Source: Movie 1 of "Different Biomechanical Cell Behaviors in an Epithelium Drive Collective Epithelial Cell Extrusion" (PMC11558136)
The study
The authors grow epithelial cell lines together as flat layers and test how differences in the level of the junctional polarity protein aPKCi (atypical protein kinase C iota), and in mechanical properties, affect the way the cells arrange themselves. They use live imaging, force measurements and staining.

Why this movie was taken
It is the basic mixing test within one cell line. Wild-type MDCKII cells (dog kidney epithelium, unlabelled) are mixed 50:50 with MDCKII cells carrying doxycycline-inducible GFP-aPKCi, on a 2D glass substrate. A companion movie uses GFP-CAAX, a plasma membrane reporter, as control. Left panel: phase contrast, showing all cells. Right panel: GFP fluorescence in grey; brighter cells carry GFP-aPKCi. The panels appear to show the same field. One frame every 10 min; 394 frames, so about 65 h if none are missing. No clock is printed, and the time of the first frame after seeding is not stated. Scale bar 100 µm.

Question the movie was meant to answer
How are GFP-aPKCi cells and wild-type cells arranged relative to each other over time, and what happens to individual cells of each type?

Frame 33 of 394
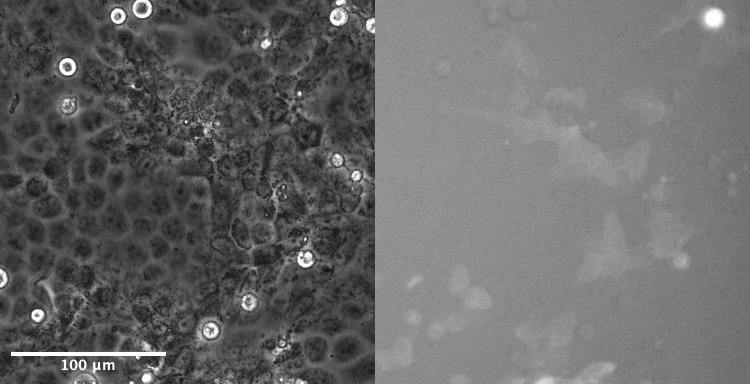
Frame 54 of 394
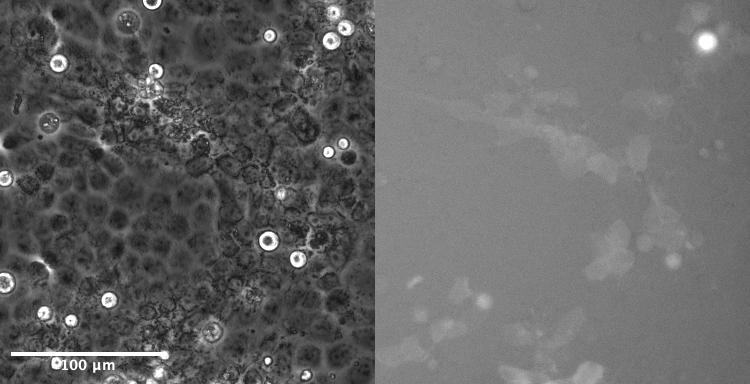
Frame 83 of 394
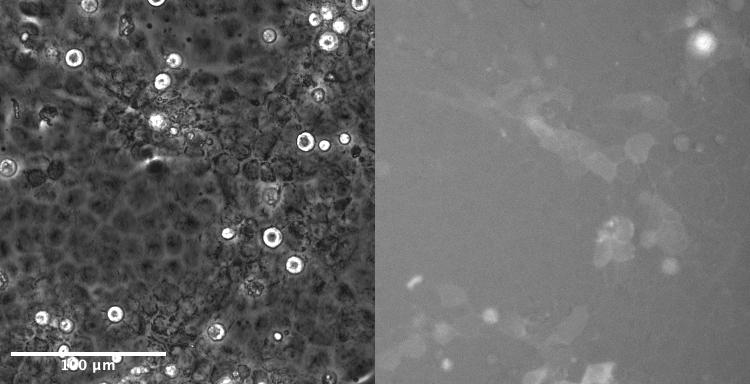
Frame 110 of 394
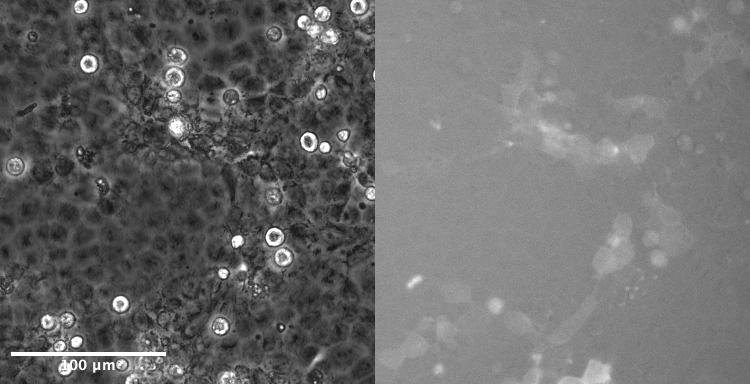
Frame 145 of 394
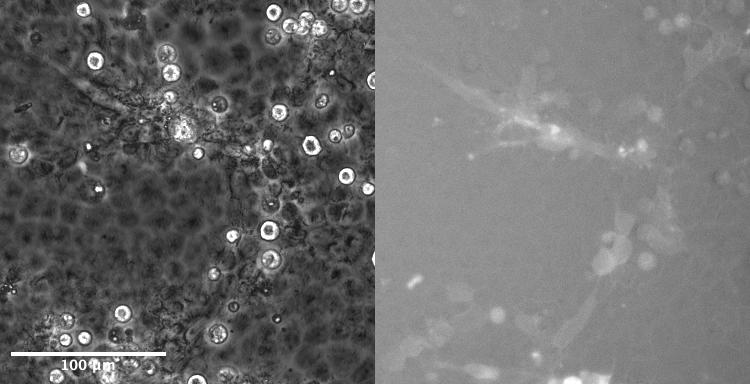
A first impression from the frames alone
Cells are lost mainly from the irregular belt, not from the densest dividing patch. Seen: the cobblestones divide throughout and stay closed, with few clear losses originating inside them. Blebbing and newly rounded cells concentrate in and beside the irregular belt. Established: crowding alone is known to trigger extrusion in epithelia, so the densest region would be expected to shed most. Inference: belt cells, including apparently unlabelled ones, may have a lower threshold for loss, or compact cells may eliminate looser neighbours mechanically.

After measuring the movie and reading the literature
Belt sheds more cells, but patch not spared
In one film of mixed kidney cells, 35 of 50 mapped cell losses began in the rougher half of the layer, where most cells carrying extra aPKCi lie, but the smooth central patch also lost cells (5 of 50, about its share of the area), and whether the label or the untidy state matters could not be separated.

The first reader saw cells lost from an irregular belt and few from a compact, dividing patch, and suggested that belt cells, even unlabelled ones, are lost more easily. The deciding test, loss per cell in each region, cannot be run: belt nuclei are unreadable after the first hours and wild-type cells carry no marker. What can be mapped is where loss begins. Strips and three rescanned windows gave 50 onsets in this one field.

Loss does favour rough tissue: 35 of 50 onsets lie in the rougher half of the field, 19 of 23 after frame 200 but only 16 of 27 before. The patch is not spared. It gave 5 of 50 onsets where its area predicts 6.3, one early and four late, and moving its border changes little. Those bodies are often small and dark, easy to miss in stills. Nor is the patch shown to be densest: early belt density is about 4 nuclei per 1000 µm2 against 2.7-3.6 in the patch.

Carriers are over-represented: 15 of 50 onsets inside a mask covering 15% of the area, a 2.4-fold rate, holding at five of six thresholds. In the first 10 h there were 14 onsets here and 2 clear losses in the GFP-CAAX film. The paper states that single aPKCi cells are extruded and marks such events along the carrier domains of this same field. Carrier shedding is therefore the likeliest main source of the belt bias, and it is in print.

Several measurements speak against a carriers-only account. The 35 onsets outside the mask are also in rougher tissue than the non-carrier area offers (p=0.005); GFP-positive and GFP-weak losers do not differ in texture; and the 13 window-added onsets include none in the mask. So a belt effect on neighbours remains open, as do weak expressors that the mask misses. Carrier identity and belt state are confounded, and the sample is one field read by one unblinded person.

Two loose ends are small. One of the 2 clear control losses was itself GFP-CAAX-positive, although the paper says such cells were not extruded. Pure MDCKII-GFP-aPKCi layers in Fig. S1C also carry bright bodies, so wild-type neighbours may not be needed. Cell-type-dependent sensitivity to crowding is established for MDCK competition. Cause and mechanism here are untested.

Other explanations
1) Belt state raises loss whatever the label: about 25%. For: the 35 onsets outside the mask lie in rougher tissue (p=0.005). Against: the 19 that are also GFP-weak show only 0.52 against 0.46; weak expressors not excluded.
2) Compact wild-type cells mechanically eliminate neighbours: about 15% and compatible with the above. Known for Scribble-knockdown MDCK. No force or compaction measure here.
3) Detection: about 15% as main cause. Patch losses are small and dark; detector-only onsets exaggerate the texture bias (1, 9, 12, 15 against 5, 0, 5, 3 window-added). Clutter hides belt losses, which acts the other way.
4) Ordinary crowding without a regional difference per cell: about 15%. For: the patch loses at its area share, mostly late (4 of 5). Against: 19 of 23 late onsets in the rougher half.
These overlap and do not sum to one.

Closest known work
Nearest: PMC11558136 (source, opened): same film, reports aPKCi-cell extrusion and marks it by the carrier domains. Left beyond it: 50 onsets mapped, 5 in the patch, GFP-weak losers, and one GFP-CAAX-positive loss in the control (n=1), which sits uneasily with 'not extruded'. PMC4848481 (opened, passages): Scribble-knockdown MDCK cells are hypersensitive to compaction beside wild type; density measured there, not here. PMC8137148 (opened, passages): density-dependent apoptosis with losers shifted to lower density, so loss need not peak where cells are densest. PMC4914932 and PMC4511643 (abstracts only): YAP-active MDCK extrusion; spontaneous MDCK competition.

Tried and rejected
Rejected: a radial-symmetry detector (about 500 points per frame); 422 low-threshold ring tracks that fire on belt texture; late nuclear counts, blurred; window candidates that were drifting bodies or debris. Withdrawn after a check: 'the texture bias sits in GFP-positive losers', which had compared two separate p values; the direct comparison is not significant (p=0.09-0.52) and onsets outside the mask are biased as well. Bright-component counts in the control include division halos and are replaced by strips. The source text was opened before the label statistics were done, so those were not blind to its claim.

